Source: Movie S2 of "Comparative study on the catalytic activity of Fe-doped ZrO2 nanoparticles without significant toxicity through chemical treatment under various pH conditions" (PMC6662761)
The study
The authors make Fe-doped ZrO2 nanoparticles under acidic, neutral or basic conditions, compare their catalytic activity, and test how they affect cultured human cell lines derived from skin, lung and kidney.

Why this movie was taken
It is one of two time-lapse movies (S1 and S2) of living HEK 293T cells (human embryonic kidney line) kept in culture medium containing the nanoparticles. Imaging was done on an automated live-cell system (Lionheart). The view is a single greyscale panel that looks like transmitted light, with no fluorescent marker visible. In the paper's bright-field images nanoparticles appear as black specks. A yellow arrow is drawn on the frames and points towards a cell; its meaning is not explained in the available text. Which nanoparticle variant was used, the dose in this movie, the frame interval, the total duration and the scale are not stated, and no clock or scale bar is visible in the first and last frames.

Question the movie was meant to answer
How do the nanoparticles and the cells interact over time, do particles enter cells, and if so when and where are they found, and does cell shape change?

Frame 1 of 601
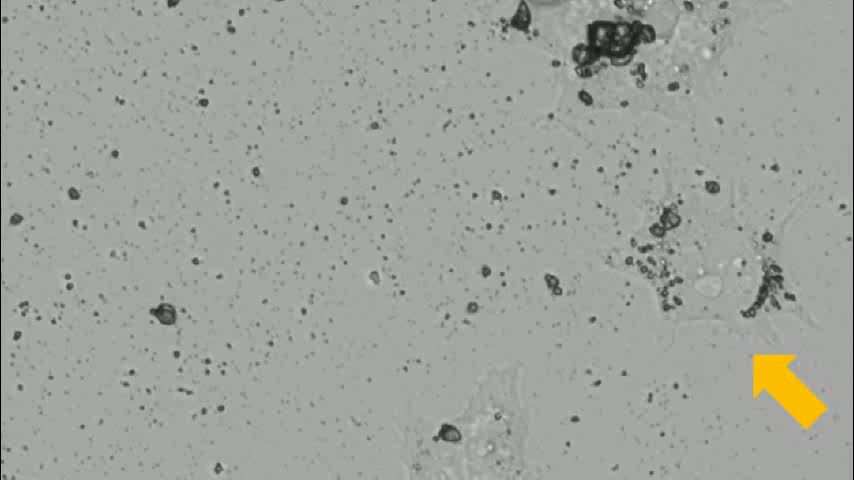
HEK 293T cells are adherent kidney-derived epithelial-like cells that hold the dish through integrin contacts and extend thin, actin-driven lamellae over it. Here at least three sparse, flattened cells, faint because thin cytoplasm barely alters transmitted light, share the surface with Fe-doped ZrO2. Single nanoparticles are far below optical resolution, so each dark speck is an aggregate, probably coated with medium proteins and settled on the dish. In other cells, small particles enter by clathrin- or caveolin-dependent endocytosis and larger clumps by macropinocytosis or phagocytosis-like engulfment; dynein then carries the vesicles along microtubules toward the nucleus and lysosomes. The movie asks whether these cells do likewise, and whether their shape suffers.

The interaction has already begun. The arrowed cell carries aggregates in two groups flanking a clearer central region, which holds a pale oval that could be a vacuole or part of the nucleus. The upper cell bears a massive clump, while the lower one has few particles. Fine specks are dense on open substrate but sparser around the arrowed and lower cells, so the cells may have gathered particles while crawling, although uneven settling would look similar. One projected view cannot separate internalised aggregates from those stuck to the membrane. The cells remain spread, without obvious rounding or blebbing.

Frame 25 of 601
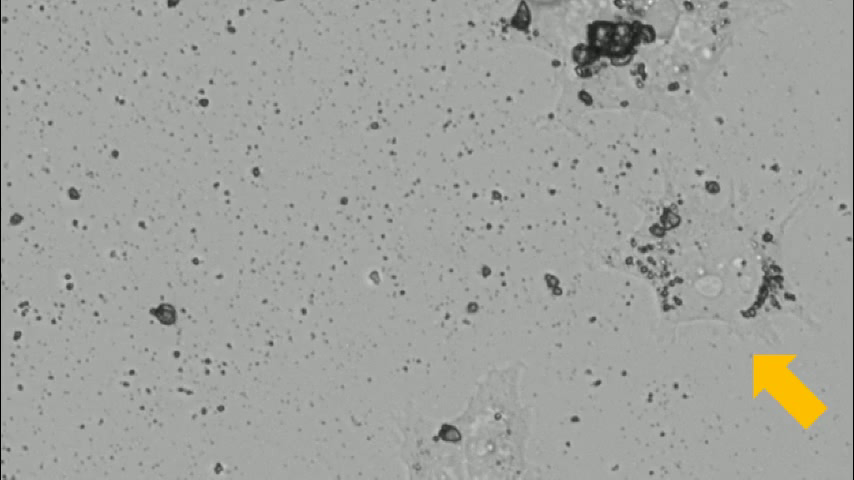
The cells show no new behaviour, because this is still the first time point, held on screen; the unchanged aggregates and margins do not mean that uptake, release or vesicle transport has paused. Dynein can move a vesicle micrometres within seconds, so any such traffic would need closer sampling, and surface-bound aggregates cannot be told apart from cargo in endosomes or lysosomes here.

The held view does describe the arrowed cell's mechanical state. Its margin curves inward between pointed corners and keeps thin processes on the side away from the speck-rich dish. That outline suggests actomyosin tension pulling against integrin anchorage, so adhesion is probably intact despite the load. The pale oval has a fainter rounded body beside it, still compatible with vacuoles or nuclear material. The neighbouring cells also stay spread, without blebbing or rounding.

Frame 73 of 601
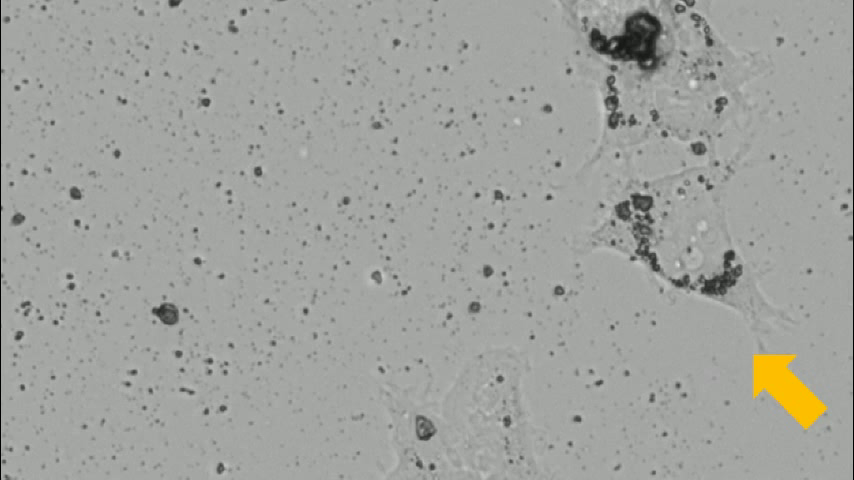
The arrowed cell has rearranged, drawing in its far side and carrying its particle load with it. Its two aggregate groups now form a nearly continuous crescent around the clear central region, probably the nuclear area. Internalised vesicles gathered by dynein would fit, but membrane-bound aggregates swept by cortical actin flow could look similar. The crescent lies just inside a taut, inward-curving margin, and a forked process remains anchored beyond it, suggesting actomyosin contraction against surviving adhesions.

The cells are also clearing the dish. Roughly half of the specks lying next to and between the arrowed and upper cells have gone, against about 7% on the far dish, where settled specks stay put. Particles stuck to the dish are therefore being taken up, picked up or swept aside by cells.

The upper cell has extended toward this cell until their edges nearly meet. It now holds aggregates along its flank, while its large clump has changed shape and a separate clump beside it has gone, perhaps collected. The lower cell has also shifted its large aggregate. All three remain spread and motile, without blebbing.

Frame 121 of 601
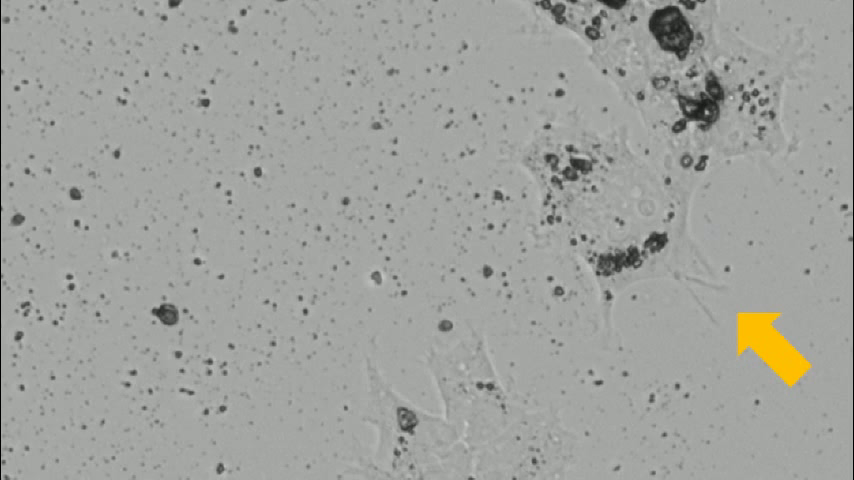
The arrowed cell has crawled toward the speck-rich dish and spread, taking its cargo along. A broad, fringed margin now reaches into the specks, probably a lamella built by actin polymerisation, while straight, branched strands remain on the opposite side, like retraction fibres held by old adhesions. The crescent has split into a compact band at one edge of the clear central region and a looser group behind the new front. The pale oval persists. The vacated ground holds few specks, which strengthens the idea that these cells collect particles as they move; cargo retained through such reshaping is probably internalised, though firm surface attachment remains possible.

The lower cell has sent out pointed processes, and a settled aggregate nearby appears displaced, perhaps tugged by one; another has vanished where the cell now spreads. The upper region holds several large clumps, but cell identities are uncertain across this single time step. The cells remain spread and motile, without blebbing.

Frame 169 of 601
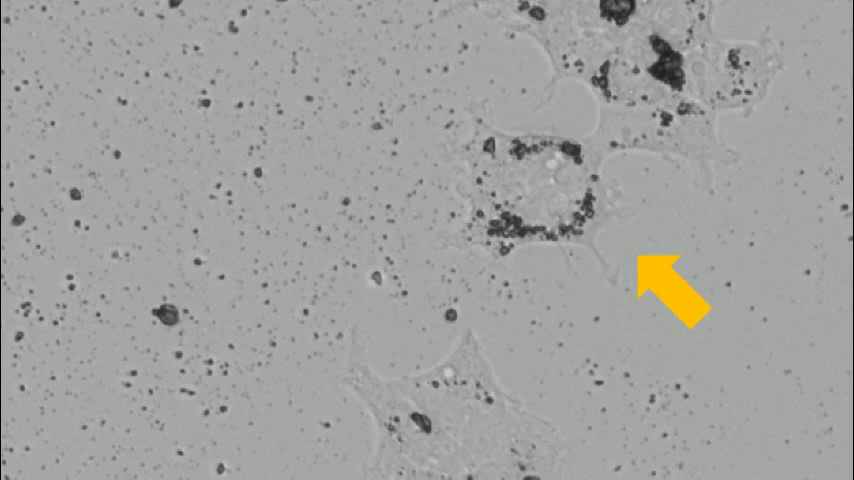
The arrowed cell has crawled further into the speck-rich dish and gathered its load into a nearly closed ring, with dense bands on opposite sides of the clear centre. That pattern fits endosomes or lysosomes packed around a nucleus that excludes them, probably by dynein-driven transport, although one projected view cannot exclude surface aggregates. The total dark load is about the same as at the previous time point, so the denser ring is mainly rearrangement. Two settled aggregates beside the cell's previous position have gone while distant ones stayed put, so it may still have collected those on the way. The pale rounded bodies in the centre, one now bright, could be vacuoles or nuclear features.

Deep inward arcs now separate this cell from the upper group, leaving a narrow bridge between them, and a tapered tail marks the vacated, sparsely specked ground. Contractile tension between persistent adhesions would produce such outlines. The upper clumps have been reshaped, and two separate aggregates below them are no longer where they lay. The lower cell has redrawn its pointed margin. Small pale bulges sit behind the arrowed cell, possibly minor blebs or membrane remnants, but no cell has rounded up.

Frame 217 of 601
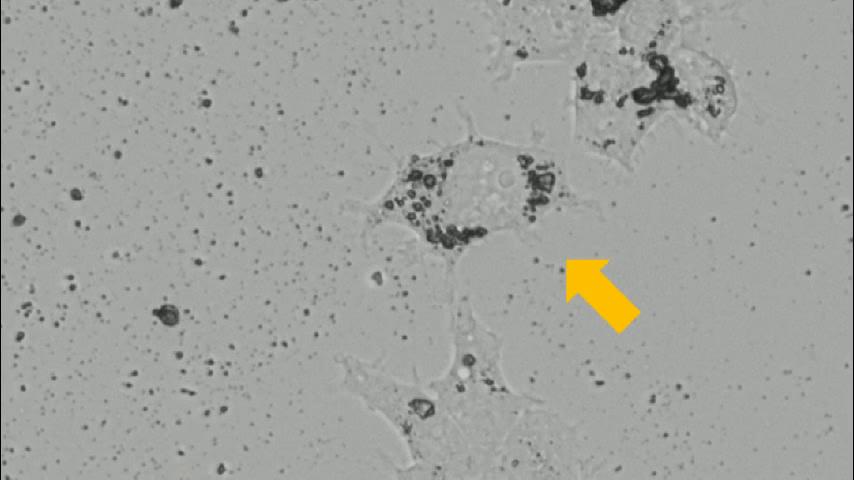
The arrowed cell has pulled free of the upper group and crawled further into the speck-rich dish, carrying its whole load. The narrow bridge is gone, and a thin strand now nearly or fully joins this cell to a tall process sent out by the lower cell. Whether it is an exploratory protrusion or a stretched adhesion is unclear.

The cargo ring has opened into three groups, yet all still skirt the clear centre. A smooth, curved border and a rounded inner body now make that centre look more like a nucleus with a nucleolus than a vacuole. Aggregates staying beside it through repeated reshaping strengthen the case for perinuclear endosomes or lysosomes, although surface cargo is not excluded.

The lower cell has probably captured the large settled aggregate that lay ahead of it: that spot is empty, and a similar body sits inside its new process. In the upper group, the clumps have become a branched chain. No cell has rounded up.

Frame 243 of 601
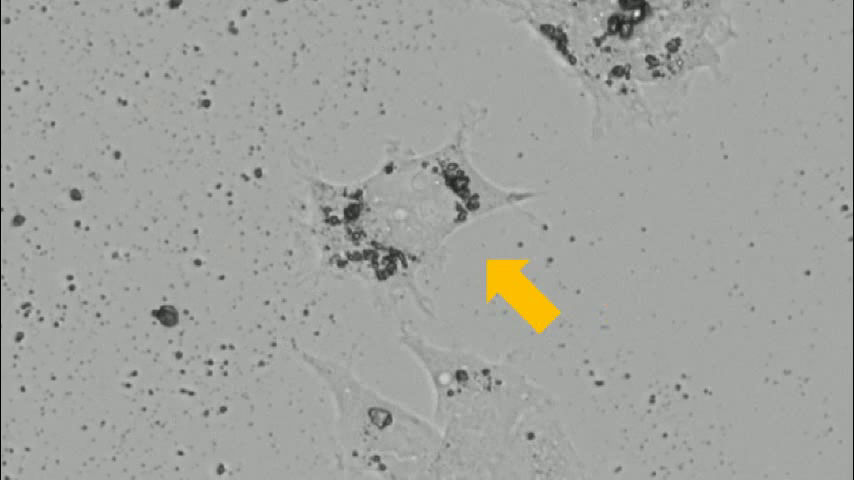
The arrowed cell keeps migrating into the speck-rich dish and has broken its link with the lower cells. It now trails a tapered, pointed tail over the vacated ground, as expected if actomyosin contracts the rear faster than old adhesions release. Its cargo travels with it: the leading groups form a nearly continuous band, and the trailing group has compacted beside the tail. Both still border the clear centre, supporting perinuclear endosomes or lysosomes, and the presumed nucleolus persists only as a faint rounded outline near the trailing cargo. The cell now covers the spot where a pale-cored body lay, so that body was overrun, displaced or collected.

A clear boundary now divides the lower group into at least two cells. The right-hand one has drawn back its tall process, so that contact was transient. The aggregate captured from the dish has moved with this cell and stays beside its pale vacuole-like body, strengthening the case for capture, while the left-hand cell holds the larger pale-centred aggregate.

The upper group has retreated, and its branched chain has become separate clusters. Distant settled specks stay put, and no cell has rounded up.

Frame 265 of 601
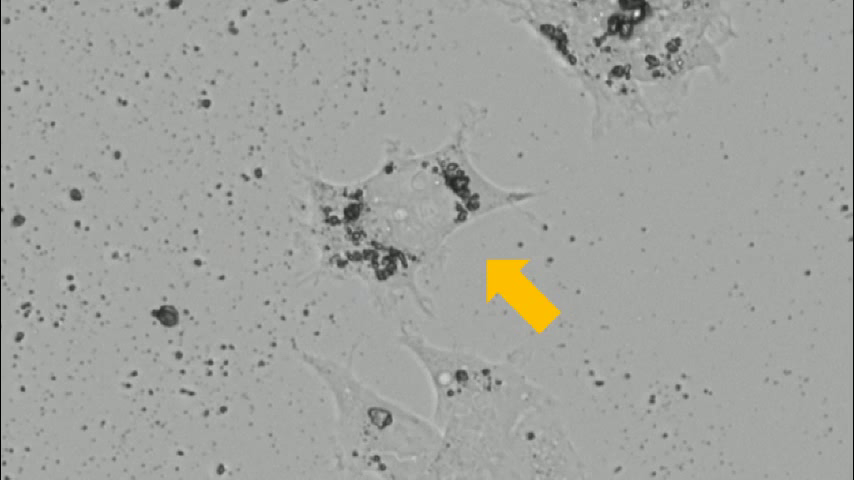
No new cell behaviour can be read here: this is the same held time point, so the unchanged cells and cargo say nothing about whether migration or vesicle transport has paused.

The held view does add detail to the arrowed cell's clear centre, which contains a pale spot as well as the faintly outlined rounded body near the trailing cargo. HEK 293T nuclei commonly contain several nucleoli, which would fit, but small vacuoles lying over the nucleus could look the same. The aggregates flank this region instead of scattering across it, as expected if the nucleus excludes endosomes and lysosomes, although one projected view still cannot prove they are inside the cell. The cell keeps its anchored tail and spread margin, so adhesion appears intact at this time point.

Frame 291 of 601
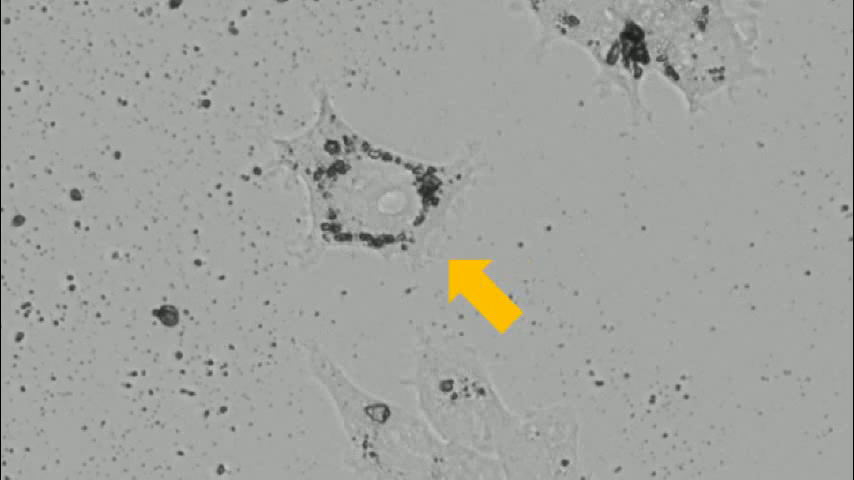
The arrowed cell has released its rear and shifted further from the neighbouring cells, probably as actomyosin contraction broke the adhesions holding its tapered tail. A low, fringed margin replaces that tail, while a new pointed process extends at the opposite end. Its cargo has rearranged from separate masses into a nearly closed, angular ring, single-file in places. No large aggregates remain on the vacated ground, so the load moved with the cell.

The ring fits endosomes or lysosomes confined to the narrow cytoplasm between nucleus and cell edge, though surface aggregates swept there by cortical flow are not excluded. Inside it, a rounded outline, probably the nuclear envelope, encloses a pale oval larger than the earlier spot: a nucleolus, or a vacuole overlying the nucleus.

In the right-hand lower cell, the pale vacuole-like body is no longer visible and the process has been drawn back further, but the captured aggregate persists among several small ones. The upper group has reclustered much of its load into a compact mass. No cell has rounded up.

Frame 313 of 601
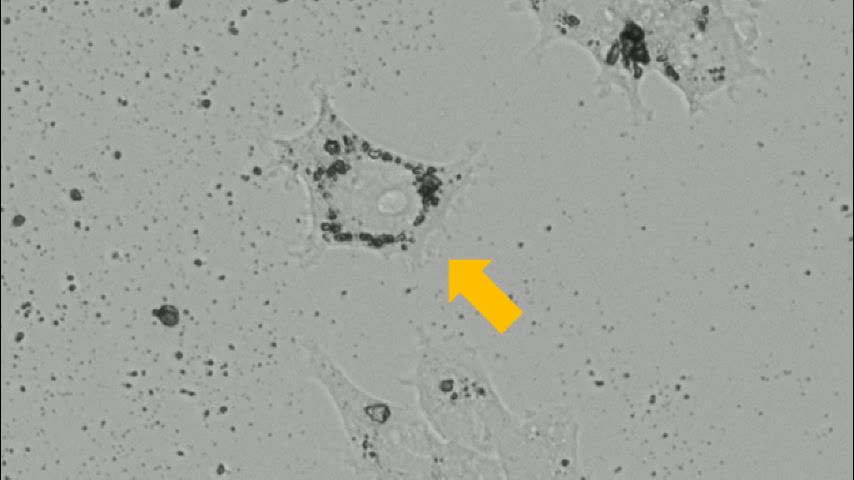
The cells show no new behaviour because this is still the same held time point, so the unchanged cargo ring and margins do not mean that migration or vesicle transport has stopped.

The held view does clarify the lower neighbours. Pale boundaries separate the cell with the large, pale-centred aggregate from the one holding the darker, captured aggregate and several smaller ones, and a third, flatter cell with a scant load appears to lie beyond it. Neighbouring cells therefore carry quite different amounts and sizes of particle.

In the arrowed cell, some ring members also have pale centres. They could be vesicles with particles around their rims, but settled aggregates on the open dish look similar, so refraction by the clumps themselves is equally plausible and this is not evidence of uptake. The cell's inward-curving sides and fringed, pointed corners still indicate tension against intact adhesions.

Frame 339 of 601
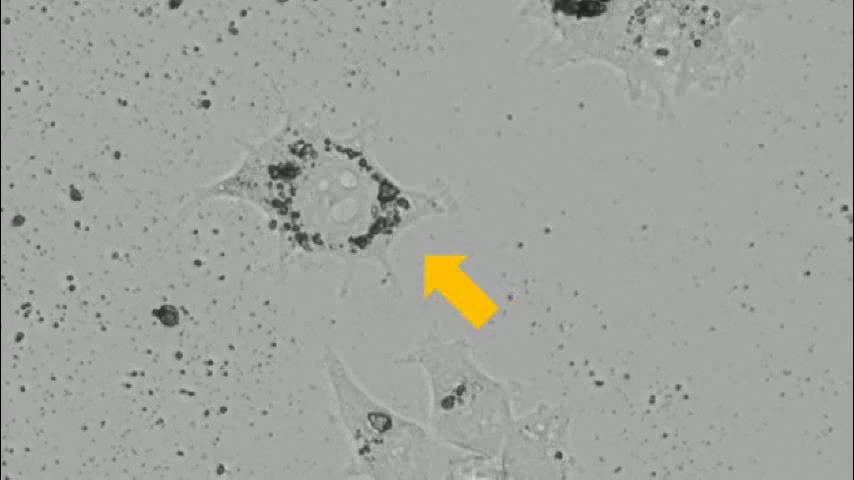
The arrowed cell has shifted further from the upper group, and its cargo has rounded into a ring closely fitted around the clear centre. The ring has now kept to that border as the cell changed outline from angular to spindle-like, as expected if endosomes or lysosomes are held against the nucleus by dynein; this favours internal cargo without proving it. The centre now shows several pale bodies instead of one dominant oval. Multiple nucleoli would fit, brought into view by a change in nuclear orientation or focus, but vacuoles over the nucleus remain possible.

Tapered processes anchor opposite ends, while thin strands extend toward the lower cells. One strand passes over a speck, and several fine specks nearby have gone, so the cell may be gathering them, though they could have been dislodged.

The upper cargo is now a dense mass beside a cell with scattered small aggregates; which cell holds which is unclear. Three lower cells are now clearly outlined. They have sharpened their processes, and the middle one has clustered its small aggregates. None has rounded up.

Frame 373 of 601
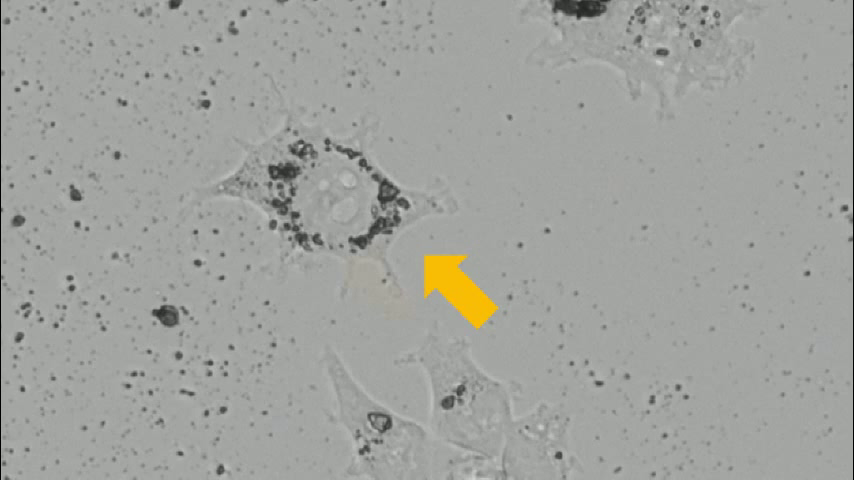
The cells show no new behaviour, because this is the same held time point; the faint tint beside the arrowed cell is the next arrow position starting to dissolve in, not material released by the cell.

The held view sharpens two points. The strand passing over a speck continues to a blunt tip, so the speck lies on, in or beneath the process. That fits a protrusion contacting a particle, but contact alone does not show capture. The arrowed cell's broad tapered end also contains many fine dark granules outside the perinuclear ring. These could be small particle-bearing endosomes not yet gathered to the nucleus, which would fit inward sorting of cargo, but ordinary organelles or specks trapped under the cell would look similar. Three pale bodies lie within a smooth rounded border, compatible with nucleoli in one nucleus, though overlying vacuoles are not excluded.

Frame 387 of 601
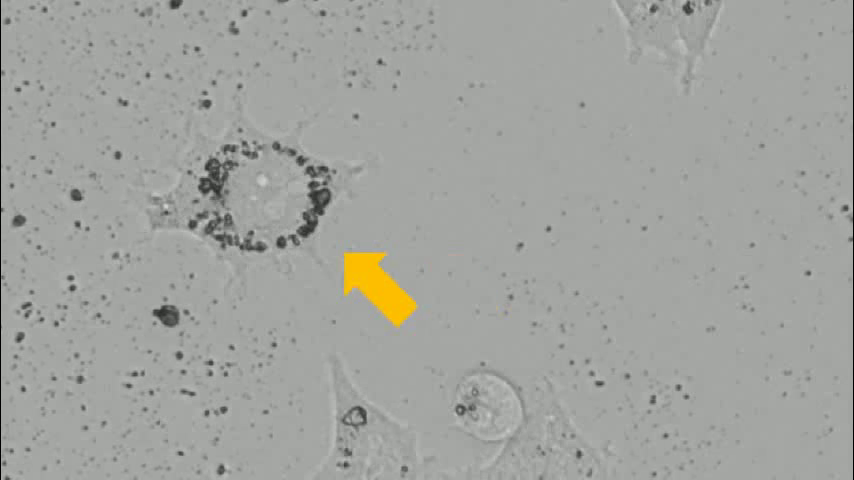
The middle lower cell has rounded up, the first to do so in this movie: its tapered processes are gone and it is now a smooth, nearly spherical body with aggregates clustered to one side. It lies where the spread cell with small aggregates sat, between two neighbours that keep their places, so it is very probably the same cell. Mitotic rounding, in which cells dismantle most focal adhesions (PMC9106588) and stiffen the actomyosin cortex, fits the smooth, unblebbed outline. Stress-induced detachment or early death is also possible; division or fragmentation would distinguish them. Its neighbours on both sides stay spread, so rounding is not a general response to the particles.

The arrowed cell has crawled further from the upper group, carrying its ring almost intact and more circular. Cargo keeping its arrangement while the cell shifts by roughly a nuclear width again favours perinuclear endosomes or lysosomes. Its forked process has withdrawn, leaving faint strands, probably retraction fibres, while granules persist in the leading lobe. The upper cell's dense mass has left the view.

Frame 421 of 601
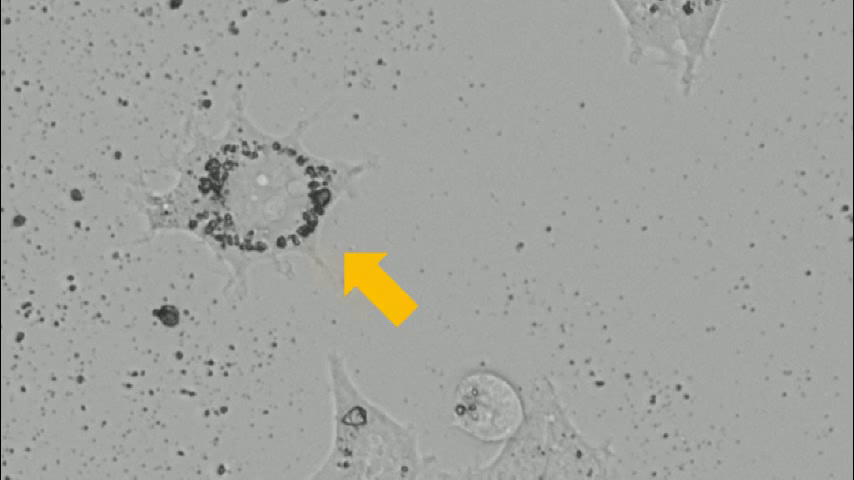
The cells show no new behaviour, because this is the same held time point; it cannot tell us whether the rounded cell is about to divide, respread or die, nor whether the arrowed cell has paused. The faint tint beside its strand is the next arrow position dissolving in.

The held view does temper the mitotic reading. The rounded cell has a smooth, continuous edge without blebs, as mitotic rounding would give, but no chromosome plate can be made out inside it, so early stress-induced detachment stays equally open. Its aggregates lie within the outline, and if it divides they would probably be shared between the daughters.

In the arrowed cell, a rounded pale body abuts the inner side of the cargo ring, separate from the small bright spot and the larger pale oval. Lying at the presumed nuclear edge, it could be a vacuole rather than a nucleolus, so counting all the pale bodies as nucleoli is unsafe.

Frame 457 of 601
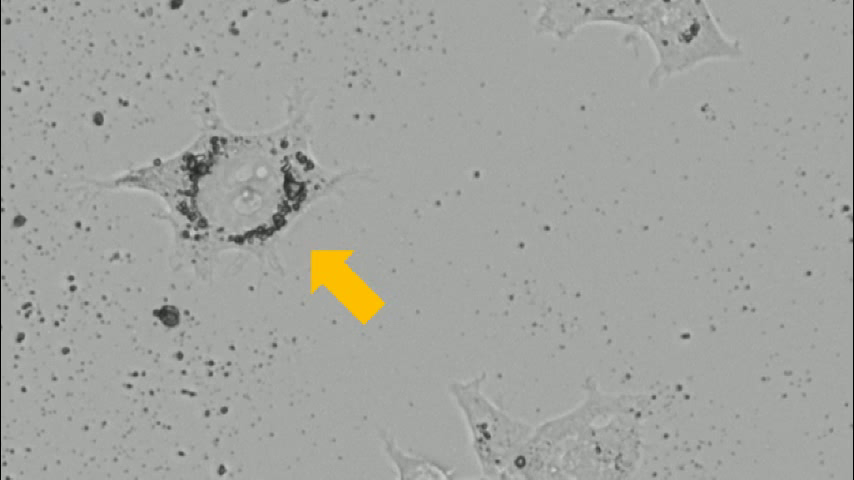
The rounded cell has probably respread. No sphere or fragments remain where it lay, and a flat cell with a pointed process and a similar handful of small aggregates now sits beside its broad neighbour. This fits re-formed integrin adhesions and argues against early death, but no daughter pair can be identified, so division is not established. The lower cell with the large aggregate has drawn almost out of view.

The arrowed cell has shifted further from its neighbours and drawn its ends into a spindle, with a long process ahead and fine strands, probably retraction fibres, behind. Its cargo has condensed from a string of beads into dense bands hugging the clear centre, with a thinner stretch along one side. That again fits dynein-held endosomes or lysosomes. The centre shows several pale bodies, one with a bright core, still either nucleoli or overlying vacuoles.

Aggregates have gone from beside the leading process, but others have appeared on previously empty dish. Single specks can therefore be displaced or dropped, so one disappearance does not prove capture. The pattern as a whole does implicate the cells: the ground this cell crossed has kept only about a fifth of its specks, while unvisited dish has kept nearly all of them.

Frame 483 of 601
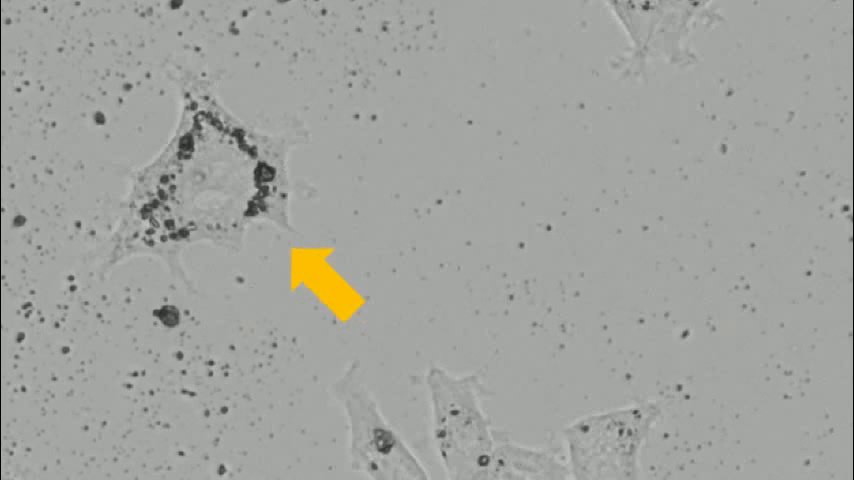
The arrowed cell has exchanged its spindle shape for a broad, multi-cornered spread, shifting slightly further into the speck-rich dish. Its long leading process has withdrawn, and new pointed feet probably mark fresh actin protrusion and adhesion, with tension bowing the edges between them. Its cargo has loosened: one dense band has become separate aggregates scattered into the widened leading lobe, a chain runs toward the new upper corner, and compact clumps remain at the rear. Kinesin-driven outward transport could do this, but vesicles may simply have spread into newly available cytoplasm. The tight ring may therefore have partly reflected confinement in a narrow cell, as well as dynein. The centre stays clear, and a smaller rimmed body inside it may be the earlier bright-cored one.

The lower cell carrying a large aggregate has probably crawled back into view, and its two neighbours have separated across a gap; whether they are daughters remains unknown. The upper cell has largely retreated. All visible cells remain spread.

